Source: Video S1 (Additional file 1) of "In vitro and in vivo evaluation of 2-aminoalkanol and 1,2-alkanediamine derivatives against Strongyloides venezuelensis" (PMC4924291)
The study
The authors test synthetic sphingosine-related compounds (aminoalcohols and diamines) on the parasitic nematode Strongyloides venezuelensis, using cultured infective third-stage larvae (L3) and infected mice, and measure toxicity to mouse macrophages.

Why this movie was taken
It is part of the motility record for aminoalcohol 4 (2-(ethylamino)hexadecan-1-ol), filmed at 24 h of treatment; companion videos cover 48 and 72 h. About 100 L3 per well were kept in water at 28 °C in 96-well plates. The assay used 1, 10, 35, 70 and 350 µM; controls were larvae in water or with edelfosine. Larvae were stimulated with natural light for 2 min and filmed through an inverted light microscope; there is no fluorescent marker. The file opens with a title card ("Aminoalcohol 4, In vitro, 24 h") and its last frame is labelled 350 µM. It probably shows labelled clips in sequence, but which concentrations or controls are included is not stated. Frame interval, playback speed and scale are not given.

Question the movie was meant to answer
Do the larvae move after 24 h with the compound, and does movement differ between the conditions shown?

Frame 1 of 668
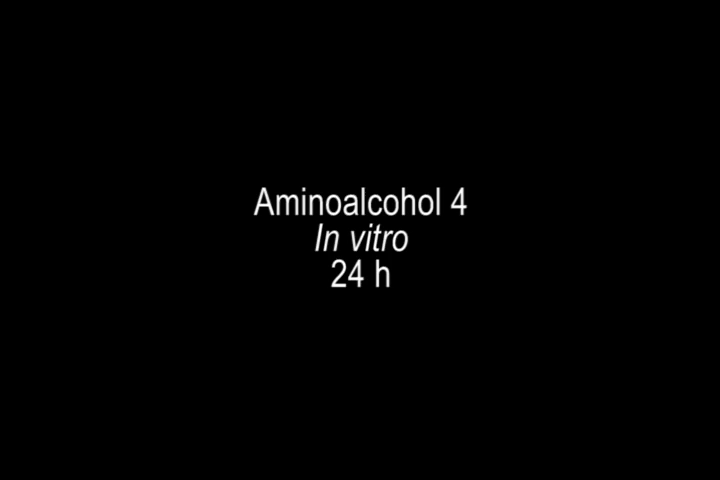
The animals under test are infective third-stage larvae of *Strongyloides venezuelensis*, slender roundworms that do not feed, live on stored reserves and must find and penetrate a rodent's skin. In nematodes generally, longitudinal body-wall muscles pull against a pressurised body cavity and a flexible cuticle. Motor neurons excite muscle on one side while inhibiting the other, sending bends along the body. Swimming therefore requires working nerves, energised muscle and intact membranes and cuticle, so motility is a useful but indirect readout of health.

Aminoalcohol 4 carries a charged amine and a hydroxyl on a 16-carbon chain, resembling sphingosine. It could plausibly insert into and damage membranes or interfere with sphingolipid metabolism, but motility alone cannot tell these apart. The larva's cuticle probably limits how much compound gets in, so dose should matter. Light stimulation helps separate resting larvae from those unable to respond, although a motionless larva could still be paralysed rather than dead.

At this point, only the title card is shown, naming the compound and 24 h of exposure. No larva is visible, so their state is unknown; the coming clips must show whether they still bend and swim, and at which doses.

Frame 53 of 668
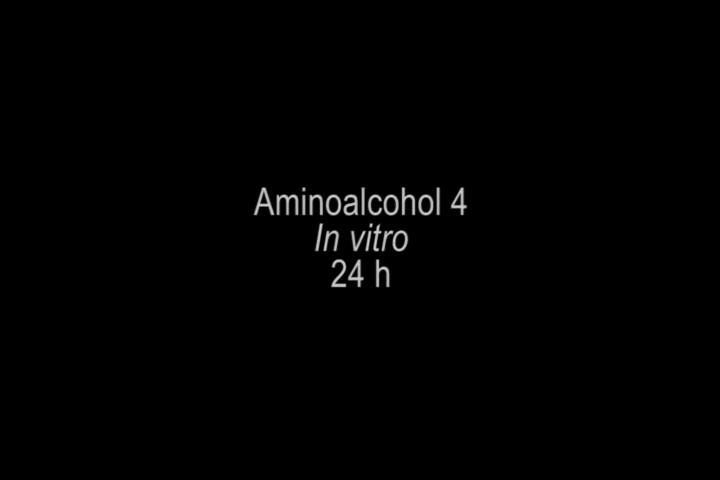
The larvae have not yet come into view, so this interval says nothing about how they respond to aminoalcohol 4; the title card is only fading out ahead of the first clip. Their motility, and any effect of dose on it, remains unknown.

The 24 h label does set what the coming clips can reveal. By then the larvae have been exposed for a full day, so the movie samples an outcome rather than the onset of any effect. A larva found motionless could have stopped within minutes or only shortly before filming. Because infective larvae do not feed, the compound probably reaches their tissues mainly across the cuticle or through body openings, and slow entry could leave some animals still moving at this time. An untreated clip, if one is included, would show how vigorously larvae swim after the same day in water.

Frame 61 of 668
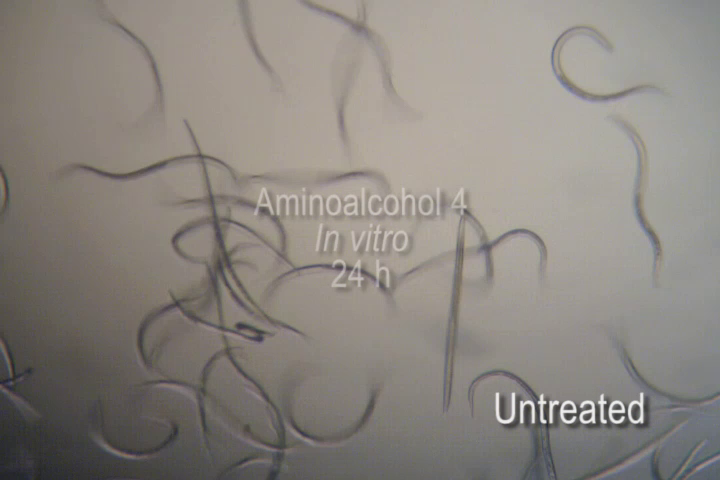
After a day in water, many untreated larvae still drive strong, rapid body bends, so their nerves, muscles and pressurised bodies are working. Within a few frames, a larva near the upper edge opens from a deep C into a shallow curve, and several lower in the well take up new arcs, some smeared by their own speed. Deep bends like these fit contraction of muscle along one side while the opposite side relaxes, with the stiff cuticle and internal pressure probably helping each body spring back.

Not every animal is equally active. A coiled larva, a gently wavy one beside it and a nearly straight one near the centre largely keep their posture. They may be pausing, and so short an interval cannot show whether they are immobile, so a few still larvae in a treated clip would not by themselves indicate a drug effect. This is the untreated reference that the earlier note hoped for; aminoalcohol 4 has not yet been tested on screen.

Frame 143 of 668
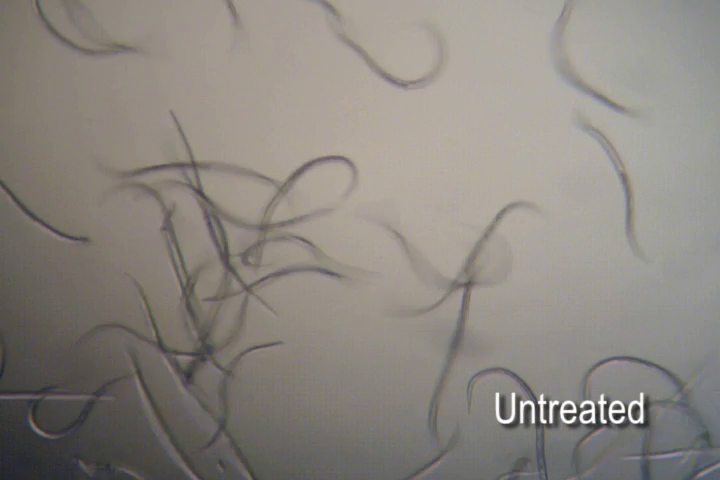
Untreated larvae keep thrashing throughout this interval, so after a day in water most still have working motor circuits and enough stored fuel to power repeated contraction. The coiled and wavy pair I earlier listed as less active are clearly mobile: the first opens and recoils, while its neighbour bows to one side, then the other, then back. That reversal supports alternating activation of muscle on the two opposing sides, as known from other nematodes, rather than passive drifting. The wavy larva needs only about 30 frames for a full cycle, reaching one extreme near frames 73 and 101 and the other near 85 and 117.

Much of this effort produces little travel: several animals flex around nearly the same spot, and others remain in a shifting tangle, probably hindered by crowding or contact. The nearly straight larva near the centre also bends modestly. One hooked larva beside the label and a straight one crossing the tangle barely change, so the control has a small inactive minority, whether resting, dead or otherwise unresponsive. Treatment must be judged against that background.

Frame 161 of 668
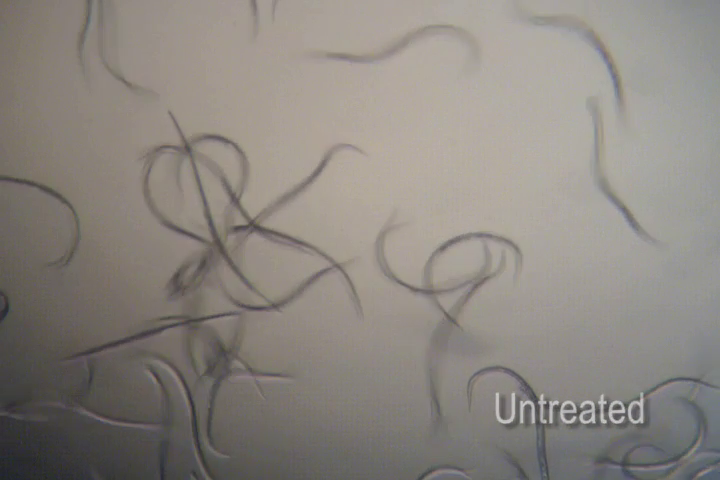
The untreated larvae are still swimming as this control clip nears its end, its label now fading, and several complete bend reversals are visible. The two larvae on the right first curve one way, straighten, then curve the opposite way. The one at the upper middle opens its deep hook into a shallow bowl and then a wave with its crest on the other side. This strengthens the case for opposing muscle bands taking turns, presumably under intact motor-neuron control. At the left edge, a gently curved larva extends and then arches into a hook, while the group near the centre recoils into overlapping loops.

The hooked larva beside the label and the straight one across the tangle hold their shape and place throughout. Because vigorous neighbours barely disturb them, passive jostling is an unlikely source of the large bends elsewhere, although the still pair may be held against the well floor. Their persistent stillness makes a short pause less likely, but does not establish death.

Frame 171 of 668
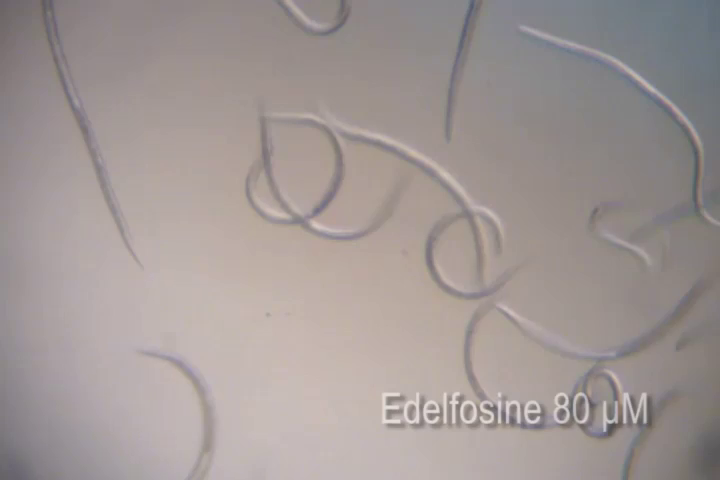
Untreated larvae keep bending until their clip fades, so the water control ends with active motor circuits and muscle. The left-edge larva unfolds its hook and reverses into an S, while a larva in the central tangle rolls its body into a tight ring. A straight larva low in the tangle apparently arches. The other straight one, crossing the tangle more steeply, still holds its shape, and the hooked animal beside the label shifts only slightly.

A different group of larvae now appears, exposed to 80 µM edelfosine. This ether phospholipid inserts into membranes and disturbs lipid rafts and mitochondria in tumour cells, and could harm nematode muscle or nerves similarly. Loops, waves and nearly straight bodies coexist, with smooth outlines and no obvious rupture. Posture alone cannot separate a swimming larva from one paralysed mid-bend, so edelfosine's effect is unresolved. Fewer animals in this seemingly closer view do not imply death.

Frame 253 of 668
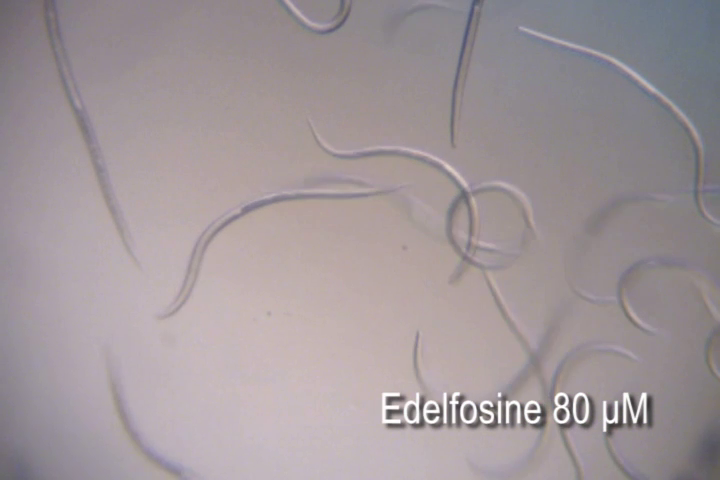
Many larvae exposed to 80 µM edelfosine still swim, so a day in this membrane-active lipid has not abolished nerve-driven muscle contraction. The looped pair near the centre opens into broad bowls and waves, and the larva at the lower left reverses its curve through an S. On the right, larvae sweep through repeated deep bends, some fast enough to blur. These reversals settle the uncertainty left by posture alone: such animals are swimming, not paralysed mid-bend.

Others barely respond. The long straight larva at the left, the gently wavy one at the upper right and the hooked one at the top edge keep their shapes throughout, while the straight larva near them only sways slightly. They may be dead, paralysed or resting. Uneven uptake across the cuticle or differing tolerance could explain the mixture, but the water control also contained still larvae. With so few animals in view, a partial edelfosine effect is possible but not demonstrated.

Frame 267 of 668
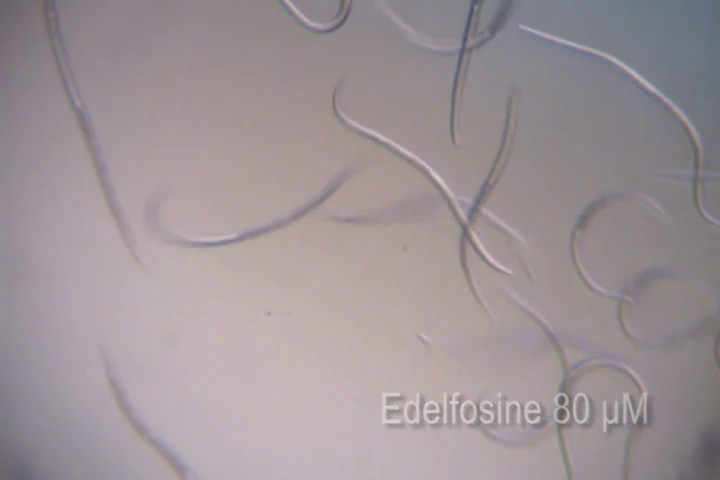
Edelfosine-exposed larvae are still generating coordinated swimming bends as this clip nears its end, its label fading. In the larva left of centre, the left end curls the opposite way first, then the new bend extends into the mid-body until the whole arch has become a bowl. That order fits muscle contraction passing along the body, as in other swimming nematodes, though I cannot tell which end is the head.

Vigour differs between neighbours. The ringed larva in the central cluster quickly opens, while the one crossing it unbends more gradually. Near the label, another sweeps its body so fast that it blurs, yet one tip stays almost in place. A large C-shaped larva on the right holds its curve after a rapid movement, so brief pauses occur among active animals.

The long straight, wavy and hooked larvae remain still, making a short rest less likely without proving death or an edelfosine effect.

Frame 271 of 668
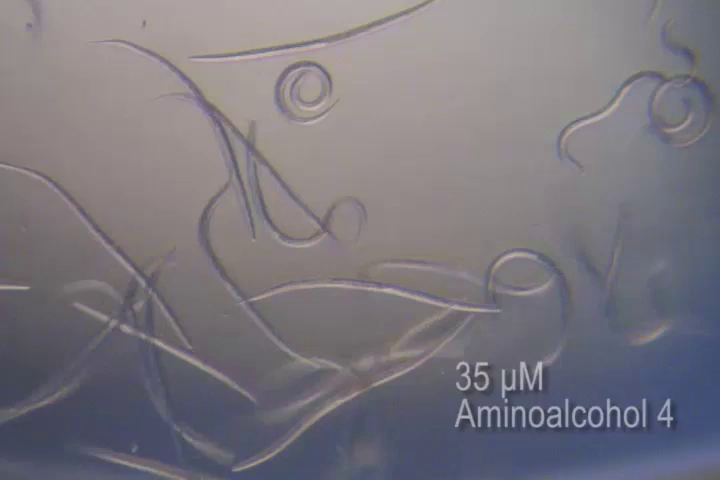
The larvae now in view are a different group, exposed to 35 µM aminoalcohol 4 for a day, so this is the first sight of animals treated with the test compound. Their bodies are still slender and smoothly outlined, with no obvious rupture, so any harm at this dose has not visibly broken the cuticle.

Two larvae are wound into tight, flat spirals, which would fit sustained contraction along one side of the body. That could be a passing posture in a living larva, since untreated animals also coiled, or muscle locked by disturbed nerve signalling or membrane damage. Others are looped, wavy or nearly straight. Faint, smeared bodies low in the crowded group may be moving, but could simply lie out of focus. Whether the spirals unwind and the straight larvae bend will show if motor control survives; one moment cannot.

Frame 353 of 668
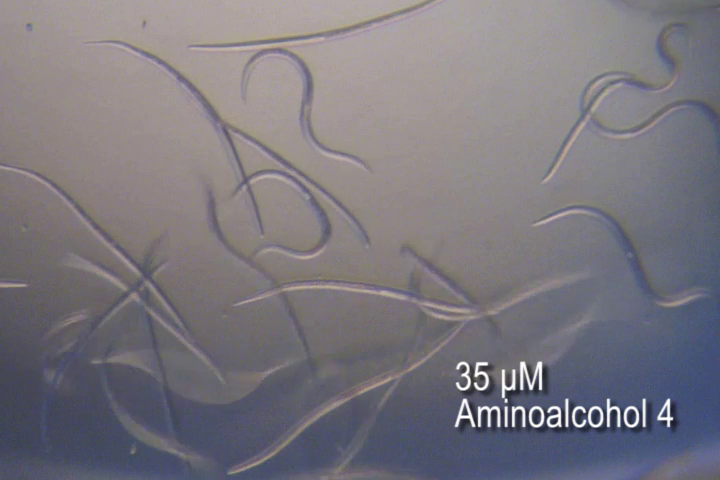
A day in 35 µM aminoalcohol 4 has left a divided population: many larvae retain working nerves and muscle, while others give no response. Both tight spirals unwind, arguing against the muscle locking I considered earlier. The upper one opens gradually, and its free end then bends the opposite way to make an S. Elastic recoil alone would only straighten it, so muscle on the other side probably contracts too. The looped larva below it similarly reshapes into a bowl with a reversed end, and blurred bodies lower in the well sweep quickly, so some animals remain vigorous. Another, lying across the still larva at the upper left, arches early in the interval and then settles into a straight line, so a straight posture alone does not mark a dead animal.

At least five other larvae, including those at the top edge and left edge and the long, gently curved ones at the upper left and centre, hold their shapes throughout. Such postures fit relaxed or dead muscle, although rest is not excluded. Still larvae seem more common than in water, suggesting a partial effect of the compound, but differences in crowding and the small field prevent a firm comparison.

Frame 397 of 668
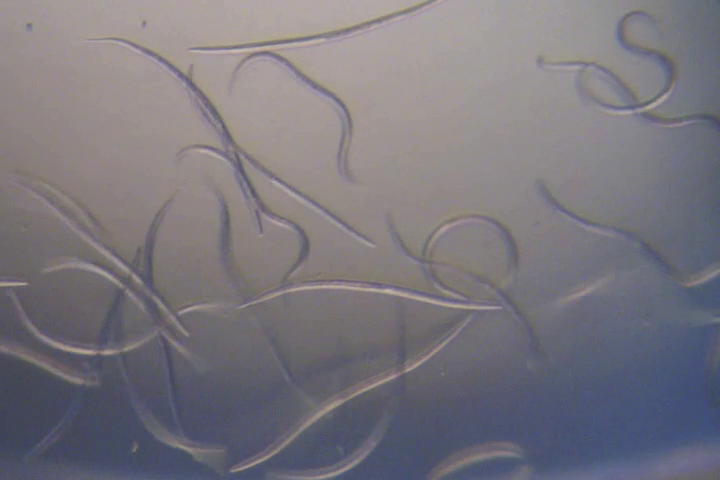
Some larvae exposed to 35 µM aminoalcohol 4 are swimming intermittently rather than steadily, which shows that stillness at this dose can be reversible. The pair at the upper right holds its posture for most of the interval, then one sweeps quickly and the two end up re-looped. Below them, a larva keeps its arch before flattening it into a shallow, oppositely bent wave. Their muscle was therefore still excitable during the pause, whether they were resting or their motor drive was weakened. The straight larva beneath the upper-left one barely stirs here, yet it arched earlier, so it too may be pausing.

Others keep bending: a larva right of centre winds progressively into a ring, the once-spiralled larva near the top curls its free end in and then out, and blurred bodies low in the well still sweep fast. The larvae at the top edge and upper left, and the long wavy one at the centre, have not responded at any point, even when touched or crossed by active neighbours. They are the likeliest to be paralysed or dead, so the partial effect remains plausible. The label has faded, ending this dose's labelled record.

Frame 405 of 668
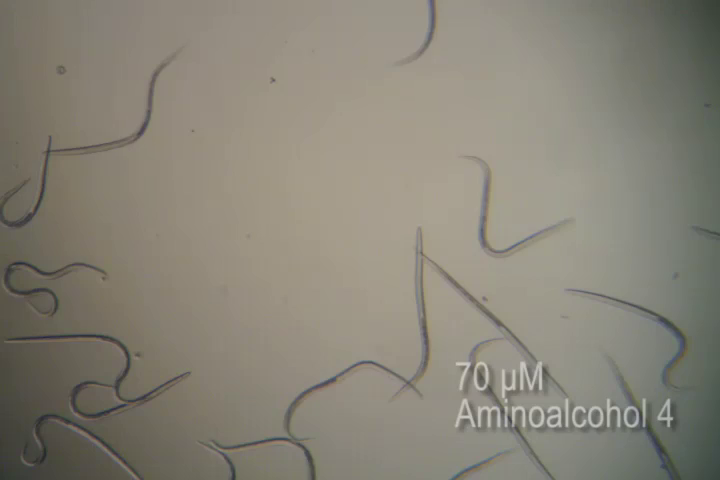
Larvae exposed to 35 µM aminoalcohol 4 are still contracting as their clip ends: the ringed larva right of centre blurs as its loop shifts, and the one crossing it flexes its lower end, while the long unresponsive bodies stay put. That dose therefore ends as a mixed population, with muscle still excitable in some animals.

A different group now appears, exposed to 70 µM for a day. Their bodies remain slender and continuous, so doubling the dose has not visibly ruptured the cuticle. Many combine straight stretches with one abrupt bend or a hooked end, as in the L-shaped larva right of centre and those along the left edge. Such uneven curvature could mean localised contraction, disturbed coordination or limp muscle, but a swimming larva can also pass through these shapes. No larva has clearly changed posture yet, though the view is too brief to call any of them paralysed or dead. Whether these bends reverse or travel will be the test.

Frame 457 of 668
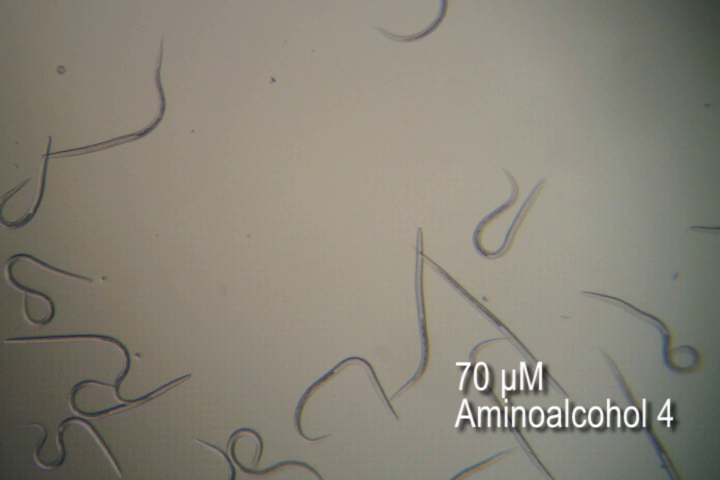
After a day in 70 µM aminoalcohol 4, most larvae in view can still contract muscle and pass bends along the body, but slowly. The L-shaped larva gradually folds into a narrow U while its upper end bends into an S, so its angular posture was not simply limp muscle. To its lower right, a larva winds its hooked end into a ring, and another at the lower edge raises an arch into a loop. At the lower left, a curled end opens and bends the opposite way, and at the left edge a looped larva lifts its free arm and then lowers it. These reversals fit contraction of opposing muscle. The long larva at the upper left also swings its free end, barely faster than can be followed.

None of these larvae thrashes. Most make only one smooth change of shape in about 50 frames, whereas a larva in water completed a full bend cycle in about 30. Repeated frames fall in the same pattern in both clips, so playback speed is probably the same and the slowing is real. Weaker motor drive, depleted energy or impaired muscle membranes could cause it. The crossed pair near the centre, the hooked larva at the left edge and the long bodies behind the label stay still, so impairment is probably partial at this dose.

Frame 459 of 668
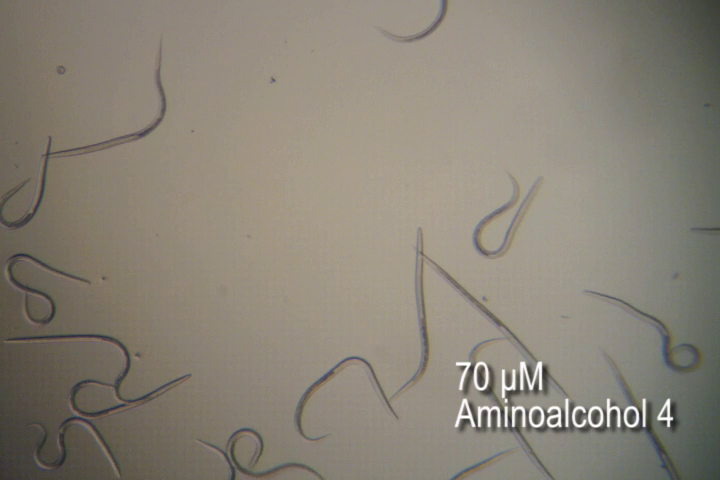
The larvae in 70 µM aminoalcohol 4 change only slightly over these two frames, as expected if their contractions are slow, but several do move. In the folded U-shaped larva, the two free ends draw slightly closer together, continuing the earlier fold, so its muscle is probably still shortening gradually. The larva with the ringed end keeps its coil closed while its opposite, slender end shifts a little. The free arm of the looped larva at the left edge and the looped larva at the lower edge also edge onward, so slow contraction is spread across several animals rather than confined to one or two.

The crossed pair near the centre and the hooked larva at the left edge hold their shapes. In so short an interval, that cannot separate a pause from paralysis or death, and it neither strengthens nor weakens the case for partial impairment at this dose.

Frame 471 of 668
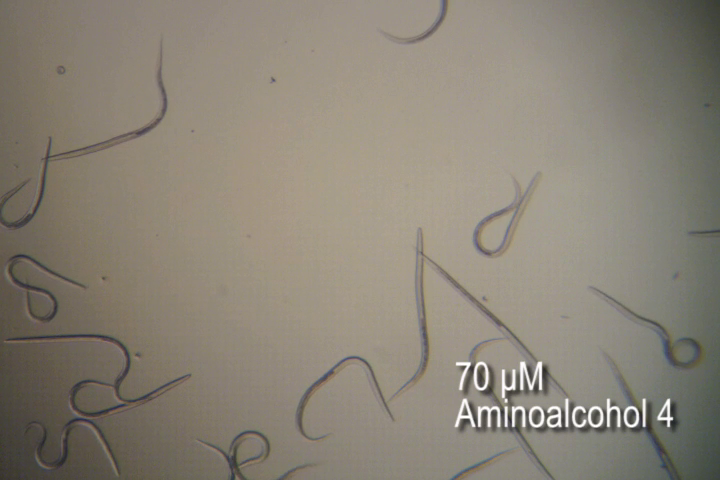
Larvae exposed to 70 µM aminoalcohol 4 still contract their muscles, but continue to do so in slow, small steps. The U-shaped larva tightens its fold until one end meets and crosses the opposite arm, closing the body into a teardrop. This favours continuing contraction over the static tension I also considered, because elastic recoil would tend to open the bend, and its still neighbours argue against drift. The ringed larva keeps its coil shut while its slender end swings gradually and straightens, so different regions of one body are behaving differently.

At the lower edge, another larva reshapes its loop as its trailing end draws out of view, and a curved animal at the left edge swings its free arm slightly. Weak motor drive or poorly powered muscle would fit such sluggishness, but neither can be distinguished here. The crossed pair and the hooked larva at the left remain still, so partial impairment remains the best reading.

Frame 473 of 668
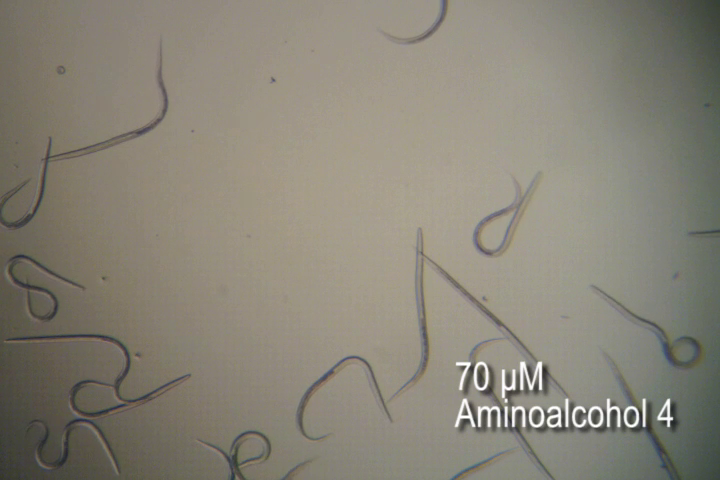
The larvae in 70 µM aminoalcohol 4 are almost unchanged over these two frames, in keeping with the slow contractions already seen at this dose. The folded larva holds its closed teardrop and the ringed larva keeps its coil. Holding a tight bend against the springy cuticle and internal pressure probably takes continued muscle tension on the inner side, although friction where the body touches itself or the well floor could help.

Small movements continue elsewhere. The slender arm of the ringed larva keeps swinging while its coil stays shut, the looped larva at the left edge shifts its free arm slightly, and at the bottom edge a larva's trailing end appears to draw a little further out of view. The crossed pair and the hooked larva stay still. So short an interval cannot distinguish a pause from paralysis, so the reading of partial impairment stands unchanged.

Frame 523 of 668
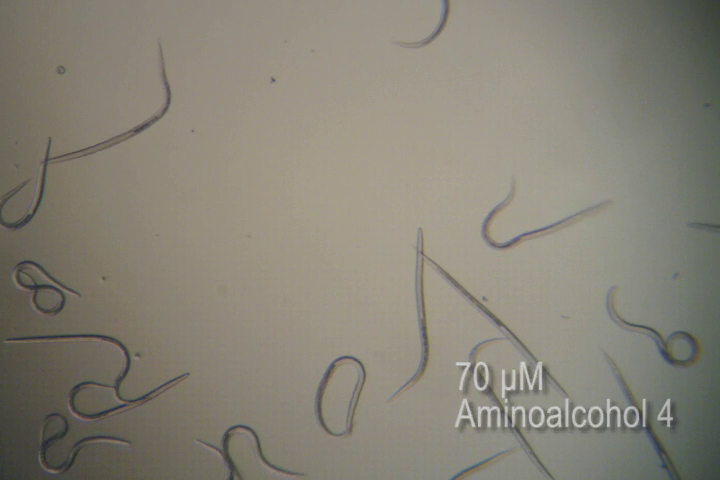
Many larvae in 70 µM aminoalcohol 4 still contract and relax their muscles as this clip's label fades, but each completes only about one slow posture change. The teardrop larva steadily reopens into a wide hook as its straight arm swings outward, so its fold was not locked contraction; relaxation and elastic recoil could account for much of this opening. Its whole fold-and-open sequence has taken over 110 frames, against about 30 for a full bend cycle in water. Closing a bend needs active shortening, and the arched larva left of the crossed pair shows it by gradually drawing its two ends together into an oval.

The ringed larva keeps its coil while its free end curves progressively, again showing that regions of one body act separately. At the left edge, the looped larva closes into a figure of eight. Along the bottom, one larva unwinds its loop into an arch, and another, at lower left, closes one end while its opposite arm lifts. The crossed pair and the hooked larva at the left edge remain still, and are the likeliest to be paralysed or dead. Partial, sluggish impairment still fits, whether from weak motor drive or failing muscle.

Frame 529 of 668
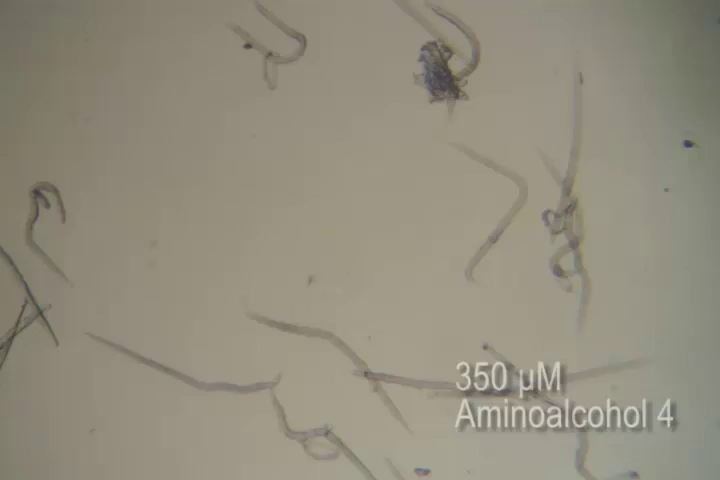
The larvae now in view are a new group, exposed to 350 µM aminoalcohol 4 for a day, and many look structurally damaged rather than merely slowed. Their bodies are pale and angular, with straight lengths meeting at abrupt bends, as in the larva right of centre and the long one at lower left. A larva near the left edge appears folded sharply back on itself. Near the right side, several bodies are twisted into a crumpled knot, and a dark clump adheres to a hooked larva at the top.

A pressurised nematode resists folding and crumpling, so these shapes suggest lost internal pressure. At this dose the charged, long-chain compound could be acting like a detergent, permeabilising membranes and letting tissue break down, though the paleness may partly reflect softer focus. The clump could be precipitated compound, debris or leaked material.

One glimpse cannot show whether any of them moves, so paralysis or death is suspected but untested. The 70 µM group barely changed as its clip faded, apart from a slight further swing of the reopened larva's arm.

